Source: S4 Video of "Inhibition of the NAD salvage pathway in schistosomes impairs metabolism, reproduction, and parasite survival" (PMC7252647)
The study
The authors ask how parasitic schistosome worms make NAD, a co-enzyme needed for metabolism. They culture worms taken from infected mice with FK866, a drug known to inhibit mammalian NAMPT, the enzyme that converts nicotinamide to NMN (nicotinamide mononucleotide), and add back possible NAD precursors.

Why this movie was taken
It is one of four matching videos of adult female Schistosoma mansoni on day 7 of culture: vehicle, FK866 alone, FK866 + tryptophan (Trp), and FK866 + NMN. This one is FK866 (250 nM) + NMN (2 mM), with 4-5 worms in one well in 200 µl medium; medium and additives were refreshed every 48 h. Single panel, transmitted light, filmed with an iPhone 7 on an inverted microscope (10x magnification). No stain or fluorescent marker is described, so colours do not report a label. The round bright area is the microscope's field of view. The first and last frames show different views; whether the plate was moved is not stated. No clock or scale bar is visible; frame interval not stated.

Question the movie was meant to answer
What do the worms look like, and how much do they move, after 7 days with both FK866 and NMN?

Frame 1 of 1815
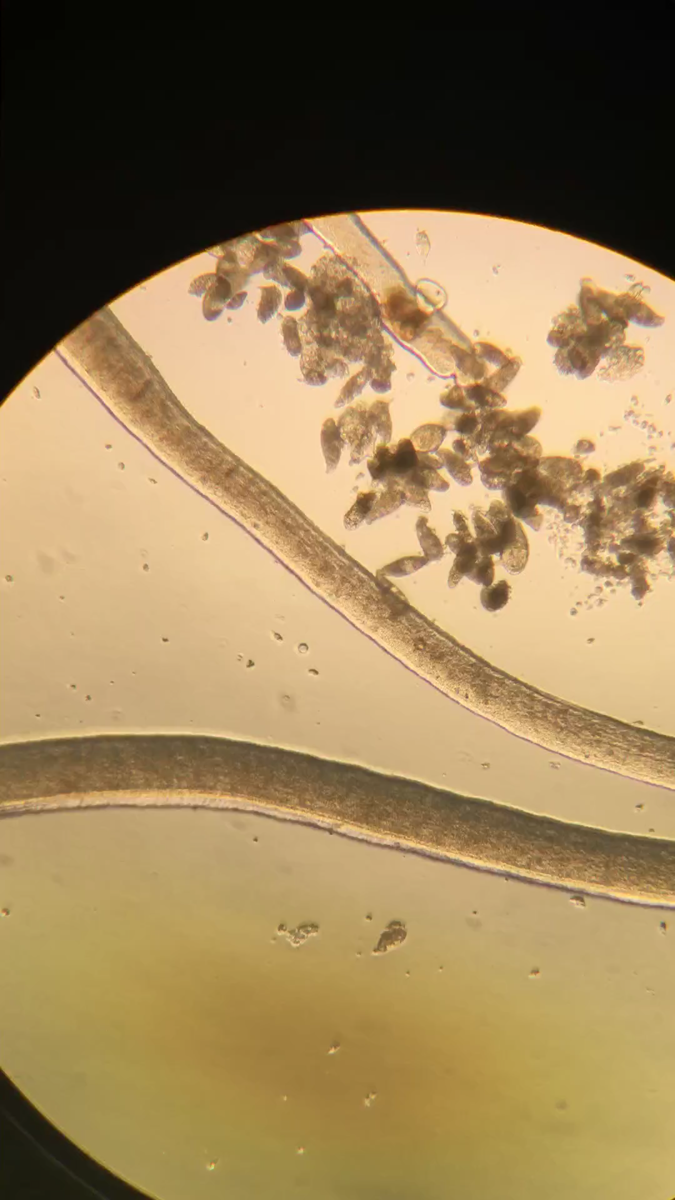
These are adult female *Schistosoma mansoni*, blood flukes that normally live in the host's mesenteric veins. A living syncytial skin, the tegument, covers circular and longitudinal muscle, which encloses the gut and the yolk-producing vitellaria. Muscle contraction, tegument upkeep and egg production all depend on energy metabolism, and so on NAD. FK866 should stop worms making NMN from nicotinamide if their NAMPT is sensitive to it as the mammalian enzyme is. NMN lies downstream of that block, so added NMN could restore NAD if the worms can use it, directly or after conversion outside their cells. Movement is the functional readout.

At day 7 the two long bodies crossing the field keep smooth, continuous outlines and dense, granular interiors, with no obvious blebbing or rupture, so the body wall looks intact. A third, paler worm end, with a dark patch that is probably gut pigment, lies among clumps of oval to spindle-shaped bodies. These are most likely eggs, many small or misshapen, mixed with granular material that may be loose vitelline cells. Females in culture commonly lay abnormal eggs, so the clumps suggest egg output at some point in culture but not when, nor that it was normal. One frame cannot show motility; intact shape alone does not establish rescue.

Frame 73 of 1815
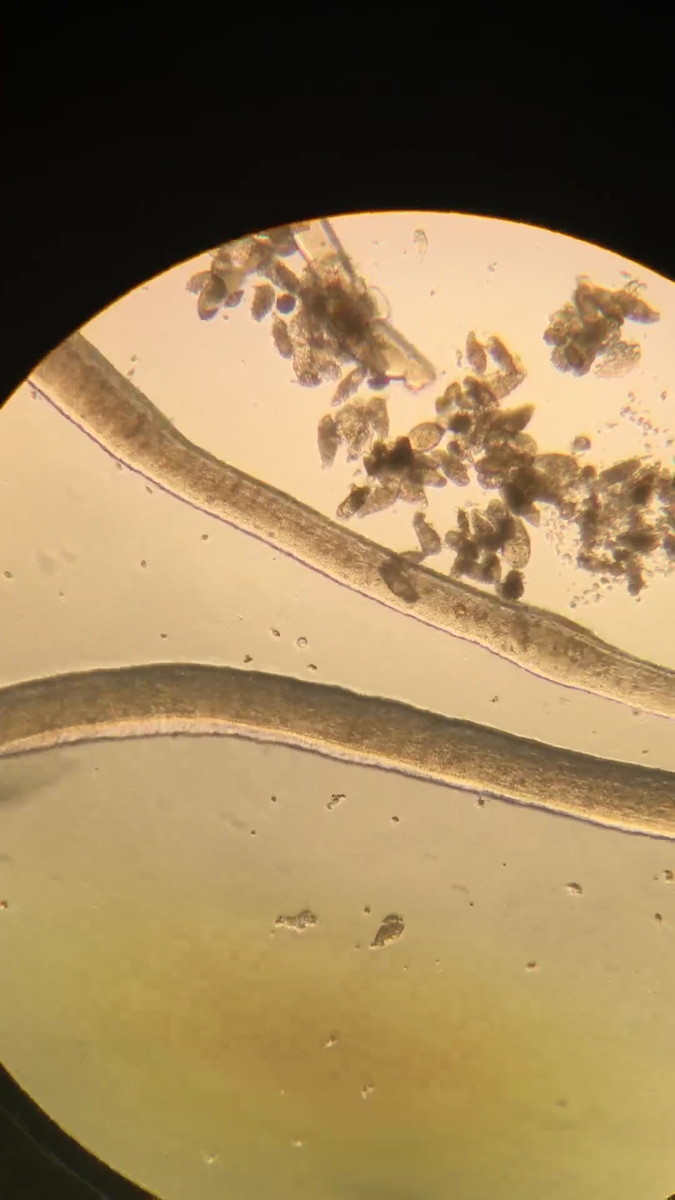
The worms are alive and moving: their body-wall muscle still contracts after 7 days with FK866 and NMN. The long worms travel sideways while most eggs and debris stay put, so this is not the plate shifting. The worm nearest the eggs flattens its bend, one stretch swinging toward the clumps while the other moves away, and comes to overlap an egg-like body. Late in the interval it thickens locally next to a narrower stretch, with coarser, darker contents. This probably reflects uneven circular and longitudinal muscle contraction, perhaps with gut contents shifting, though twisting could look similar. The third worm's paler end swings sideways by about its own width, parting from the eggs its tip had touched and becoming overlapped by a neighbouring clump. Its tip is rounded and lobed, probably the oral sucker; the overlap hides whether this end also narrows.

The lower worm slides toward the eggs with little change of shape, so contraction outside the field may be moving it. Movement implies working muscle and enough ATP, which fits NMN sustaining NAD, but only comparison with FK866 alone can show rescue.

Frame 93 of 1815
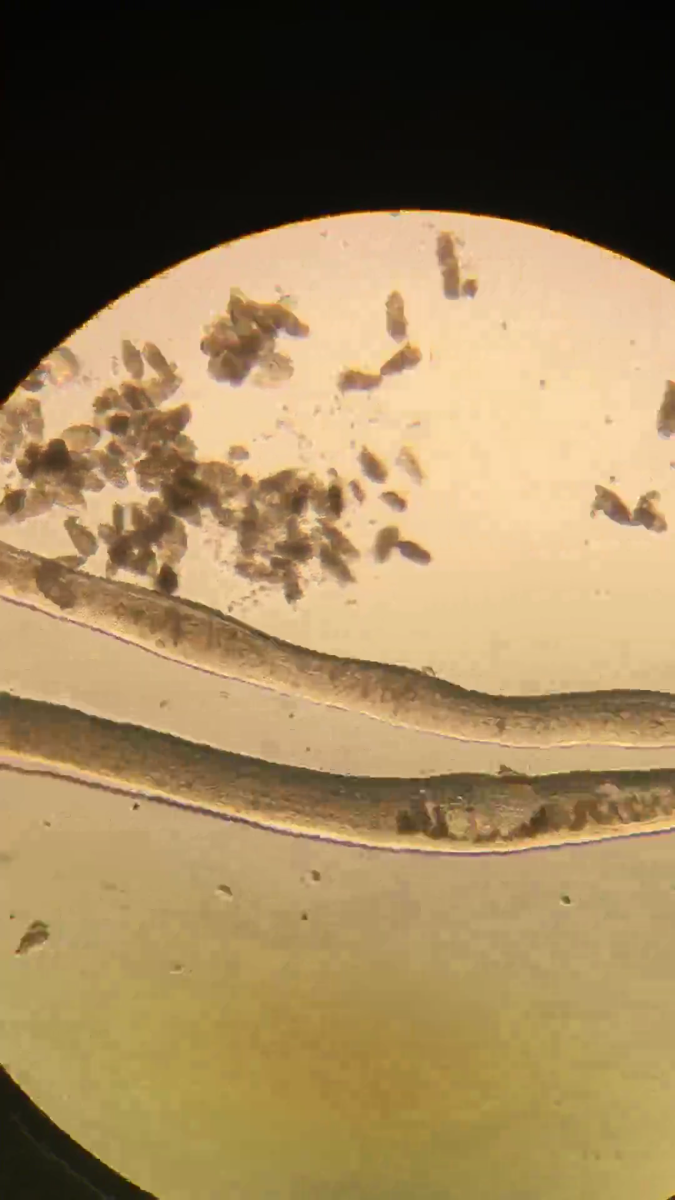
Neither worm shows clear movement of its own here. Both bodies, the egg clumps and the loose debris shift together, so the plate is being moved to bring in new stretches of the same worms. The two worms keep their bends, and the egg-like body over the upper worm stays in place on it. So brief a stretch of stillness says little about how motile they are.

The newly exposed part of the lower worm shows regional anatomy. Its uniformly dense body, probably packed with vitellaria, gives way to a paler stretch with dark, broken blocks inside. These are most likely gut contents: schistosomes digest haemoglobin and store the haem as dark haemozoin. The blocks hold their position in the body, so no gut peristalsis is visible. The paler tissue could be a naturally vitellaria-poor region or partly depleted vitellaria; this view cannot say which. The outline stays smooth, suggesting an intact tegument here too. Further egg-like bodies lie scattered beyond the clumps.

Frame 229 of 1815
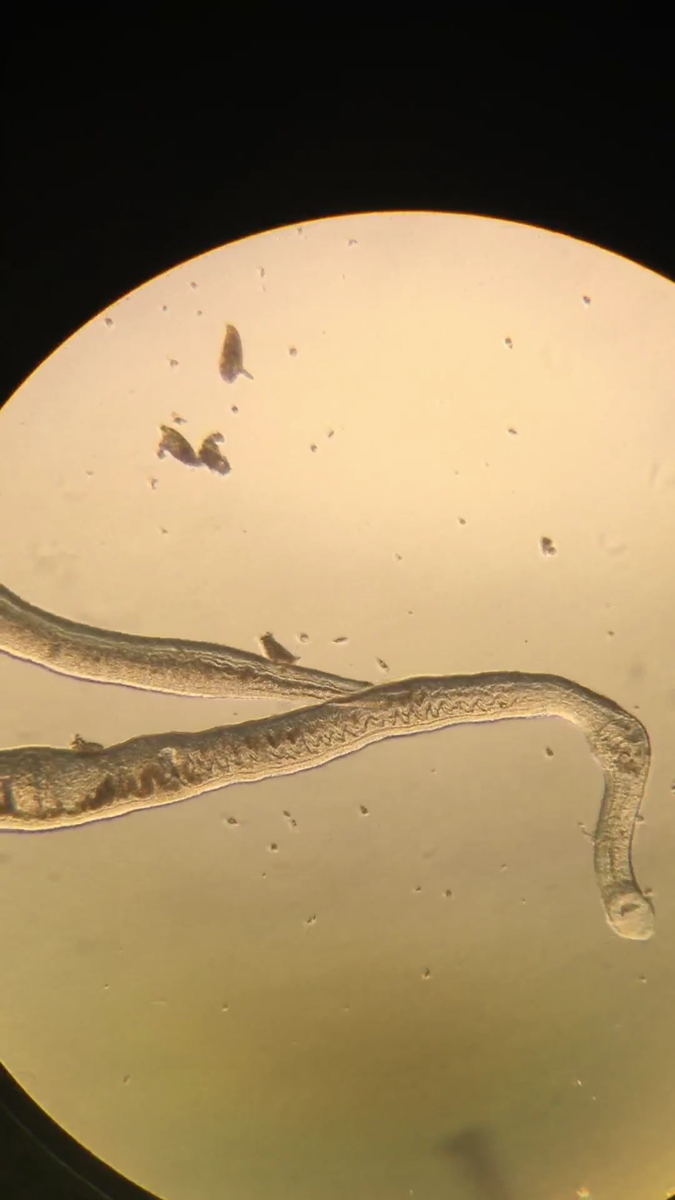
The lower worm is actively swinging its front end, so its muscles still bend the body in a coordinated way. After the plate move brings this end into view, its slender front region reaches toward the side of the upper worm, then sweeps across and folds the other way. On the way it drags or pushes one egg-like body along by two to three body widths while the other eggs stay put, so the swing has some force. It then mostly holds that bend. Longitudinal muscle probably shortens on the inner side as the other side relaxes. The rounded, cup-like tip is most likely the oral sucker, though it is not seen to grip anything.

The upper worm's tapered, suckerless end, probably its tail, also moves on its own, rising past an egg-like body and meeting the lower worm. One isolated body bears a spine-like projection, supporting its identity as an egg.

The lower worm's paler stretch now proves to lie toward the head, where females normally lack vitellaria, so depletion is a less likely explanation. The zigzag inside is probably folded gut, perhaps pleated by body shortening.

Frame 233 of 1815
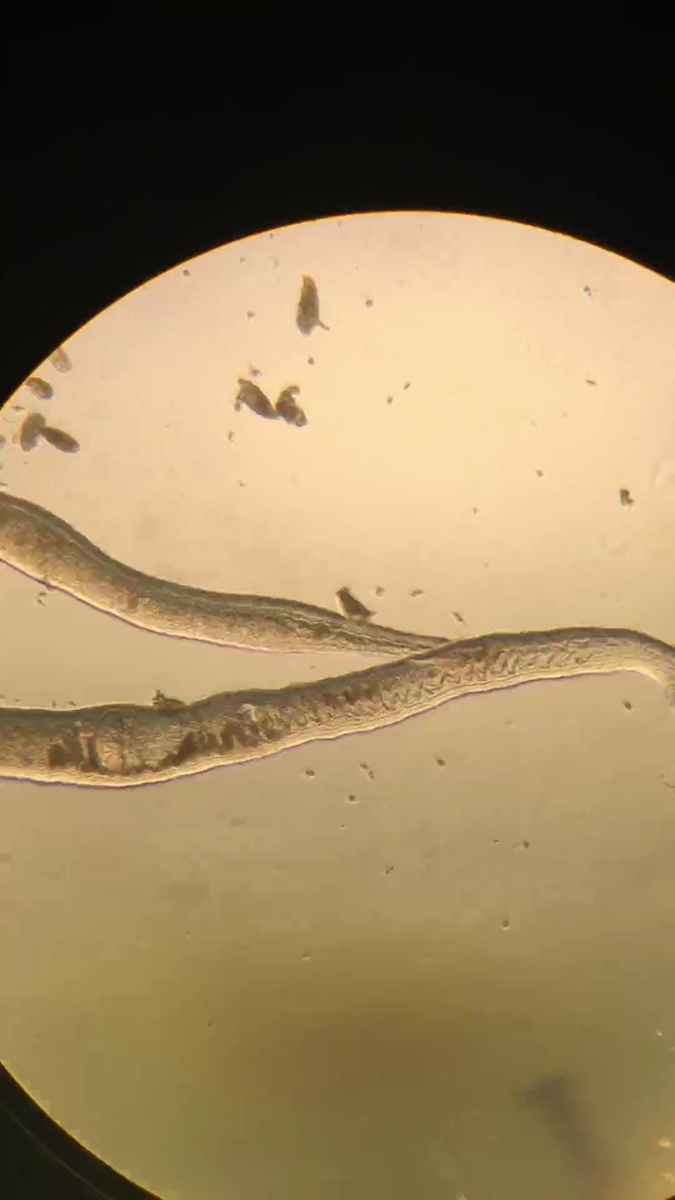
Neither worm clearly moves itself over these few frames. Eggs, debris and both bodies shift together, so the plate is being moved again, and the lower worm's head leaves view still holding its bend. This pause is too short to count as loss of motility.

The move brings back the lower worm's transition between its dense hind body and slender forebody. A pale, rounded area lies there, with dark gut contents beside and below it. In female schistosomes the ovary sits about here, between the two gut branches before they join, with vitellaria behind it, so this may be the ovary. A gut fold or swollen gut segment could look similar, and its appearance cannot show whether it is making oocytes.

The upper worm's tail carries wavy lengthwise lines, probably the walls of its single hind gut, with granular tissue alongside that is likely vitellaria. Both outlines stay smooth, so the body wall still appears intact after FK866 plus NMN.

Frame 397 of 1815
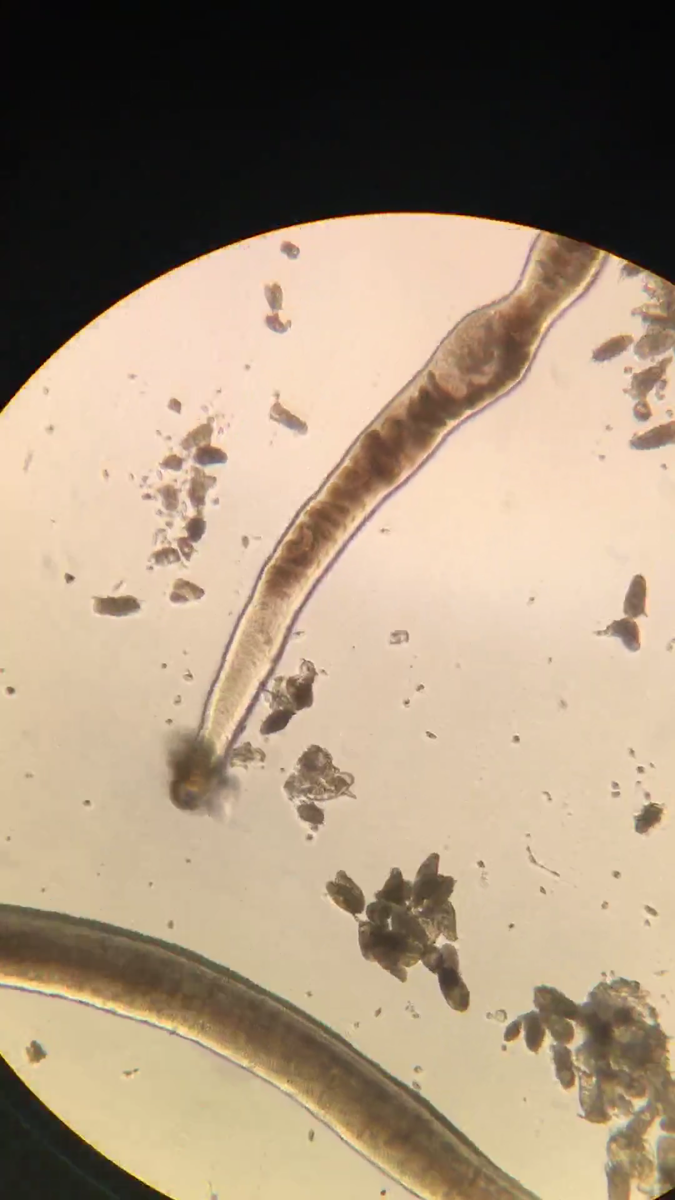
The third worm lifts and swings its head, so its forebody muscle can bend the body up as well as sideways. The pale end is first in sharp outline, with a rounded, probable oral sucker at its tip and a dark patch a short way behind, consistent with pigment where the oesophagus meets the gut. The tip then blurs, seems to shorten and turns sideways while the forebody behind it stays sharp, so it has probably tilted out of the focal plane. The pigment patch only appears to reach the tip because the clear part in front is foreshortened. Meanwhile the end pulls back and swings away from a fixed egg clump. The haze could suggest regurgitation, the route by which schistosomes, lacking an anus, void haem waste (PMC4133383). It stays with the head, however, and leaves nothing in the medium it has crossed, so no expulsion is shown.

The plate has been moved back to the egg clumps, and the exposed body confirms this end is the head. Behind the slender forebody lies a pleated, dark gut, shortened like a bellows, then a pale oval bulge that strengthens the ovary identification. The movement shows working muscle after FK866 plus NMN, but not rescue by itself.

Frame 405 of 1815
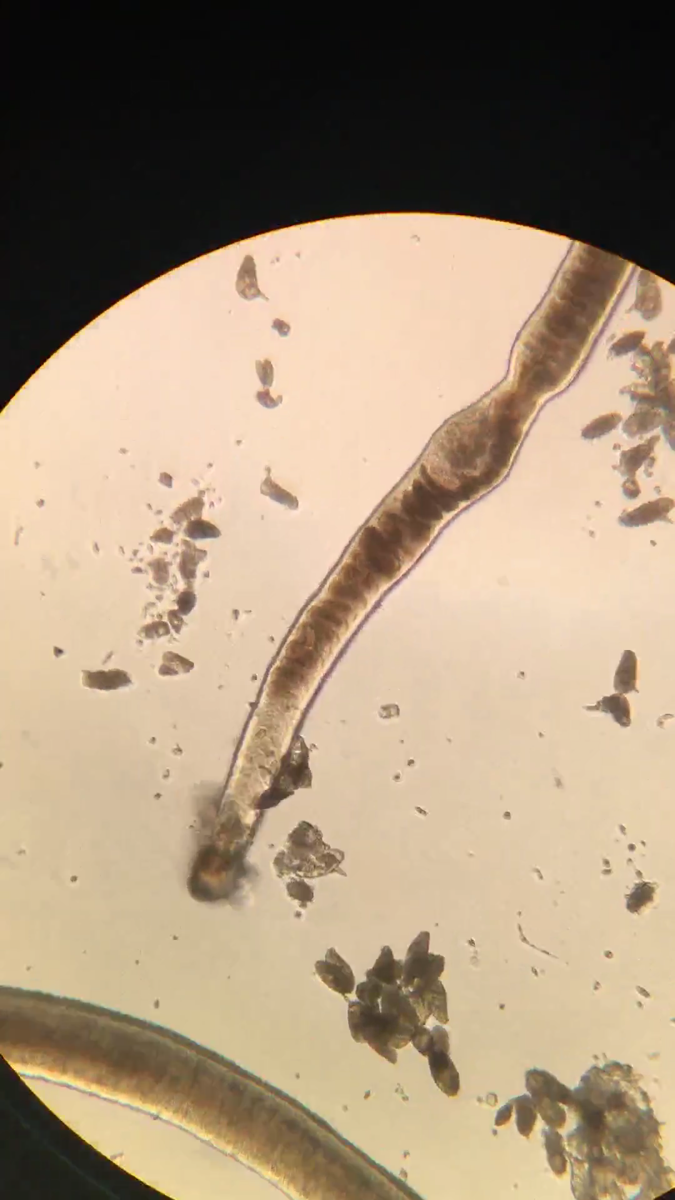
The third worm swings its head back toward the eggs it had just pulled away from, so its body-wall muscle can quickly reverse direction. The plate is moving as well, but the head travels farther than the surrounding eggs and sideways to them, until the forebody overlaps an egg-like body. The ovary region also advances while the pale forebody shortens slightly, bringing the pleated gut closer to the mouth. Longitudinal muscle is probably shortening the forebody as the body behind pushes forward. The new dark patch just behind the head is mostly overlapped debris, so it is not evidence of a fresh pulse of gut contents.

The haze around the tip travels with the head, neither spreading nor leaving a trail, as expected if the tip is still raised out of focus. The gut pigment therefore appears to stay inside the worm. The large neighbouring worm moves only with the plate.

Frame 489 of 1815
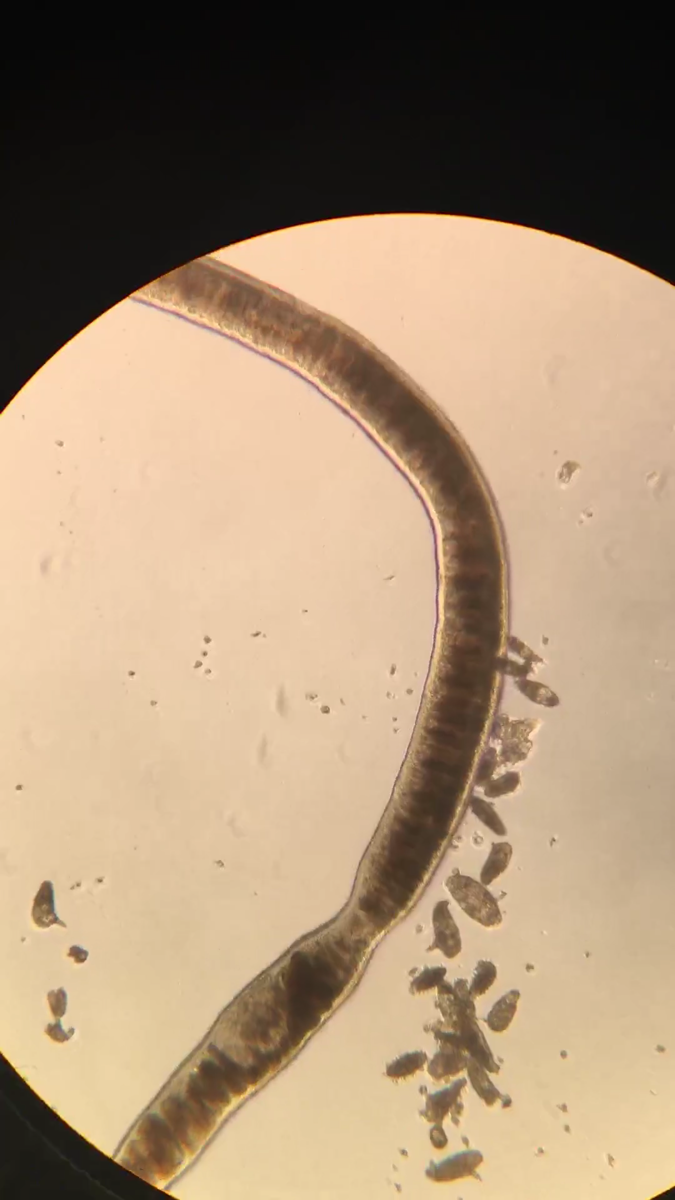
The third worm is sending a moving constriction along its body, a peristalsis-like use of its body wall. The narrow stretch begins just behind the probable ovary, shifts well tailward, then deepens and returns partway toward the ovary, while nearby eggs serve as fixed landmarks for motion beyond the plate shift. Circular muscle probably squeezes each level in turn, though lengthening and re-shortening of the segment between neck and ovary would look similar. As the neck comes forward, gut there looks thinned and paler, while a compact dark block gathers just behind the ovary, so contents are probably pushed aside and the segment shortened.

Early on, the forebody also extends past the egg debris and bends its tip sideways before leaving view.

The newly exposed hind body has a dark, cross-banded core, probably pleated gut, with paler granular margins that may be vitellaria. The smooth outline persists through deep narrowing, suggesting a flexible, intact body wall after FK866 plus NMN.

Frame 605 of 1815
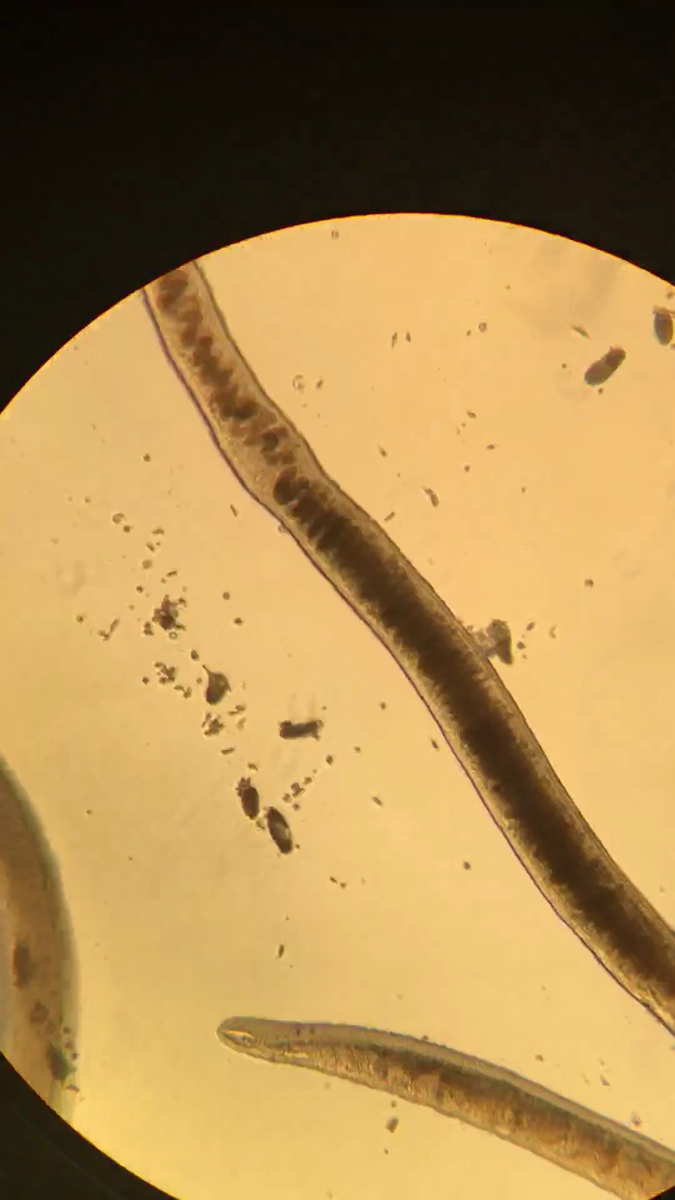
The third worm is swinging its tail, so muscle control extends to both ends of the body after FK866 plus NMN. Much of the interval is plate movement that follows this worm backward from the ovary, and its hind body ends in a taper. Late on, this tail moves clearly away from a pair of eggs, farther than the plate shift explains. A clear slit at the tip is probably the terminal excretory bladder and pore, where the protonephridial tubules drain; a small oral sucker is less likely, since this worm's head was seen at the other end.

Behind the banded gut, the tissue becomes paler and granular, consistent with vitellaria along the hind gut, though not proof of yolk production.

A neighbouring worm repeats the regional plan: zigzag gut, a pale bulge that is probably ovary, then dense hind body. Part of it shifts slightly against debris. Both outlines remain smooth, with no blebbing visible.

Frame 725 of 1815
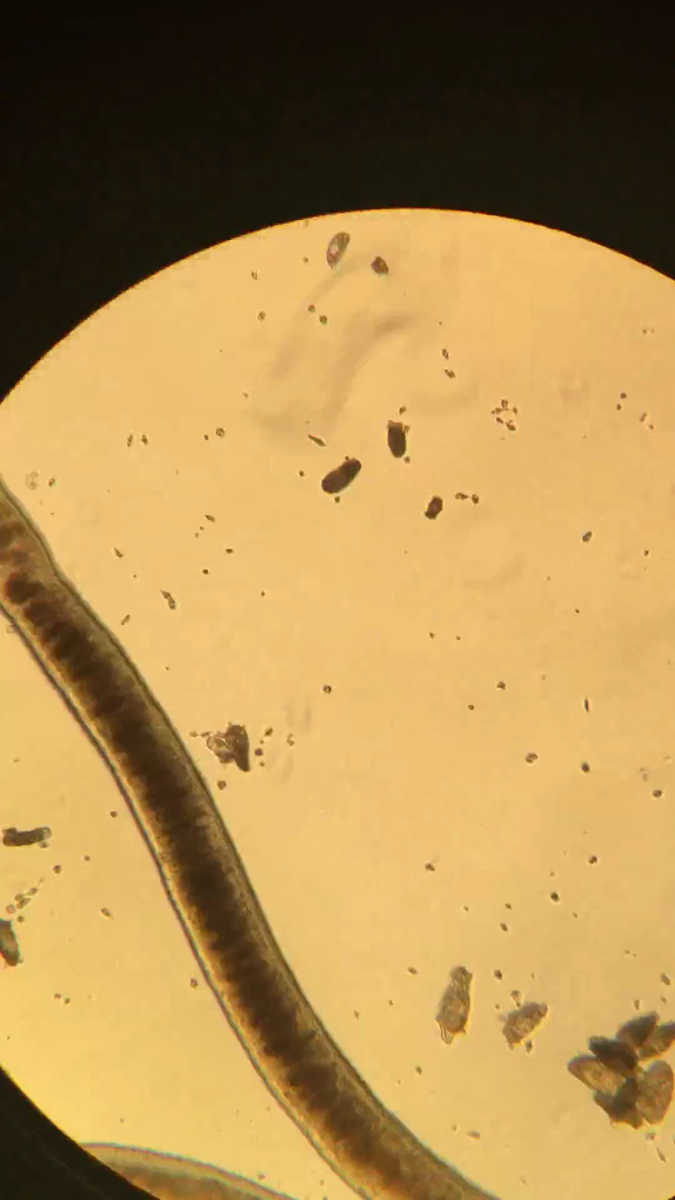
The neighbouring worm slowly bends its forebody, so its front-end muscle is active too after FK866 plus NMN. The plate moves for much of the interval, but once the head is in view it steadily swings away from a fixed egg group, while the ovary region barely shifts relative to those eggs. Longitudinal muscle probably shortens on the side the head turns toward. The movement is gentle, with no deep constriction like the third worm's.

The head shows more feeding anatomy. A small knob behind the pointed tip moves with the body, so it is probably the free ventral sucker rather than debris. A dark wedge beside it keeps its place, consistent with pigment where the oesophagus meets the paired gut branches; no expulsion is visible.

Farther back, the hind body draws slightly away from a debris clump it had touched. Its banded, probably pleated core and smooth outline persist, again suggesting an intact body wall.

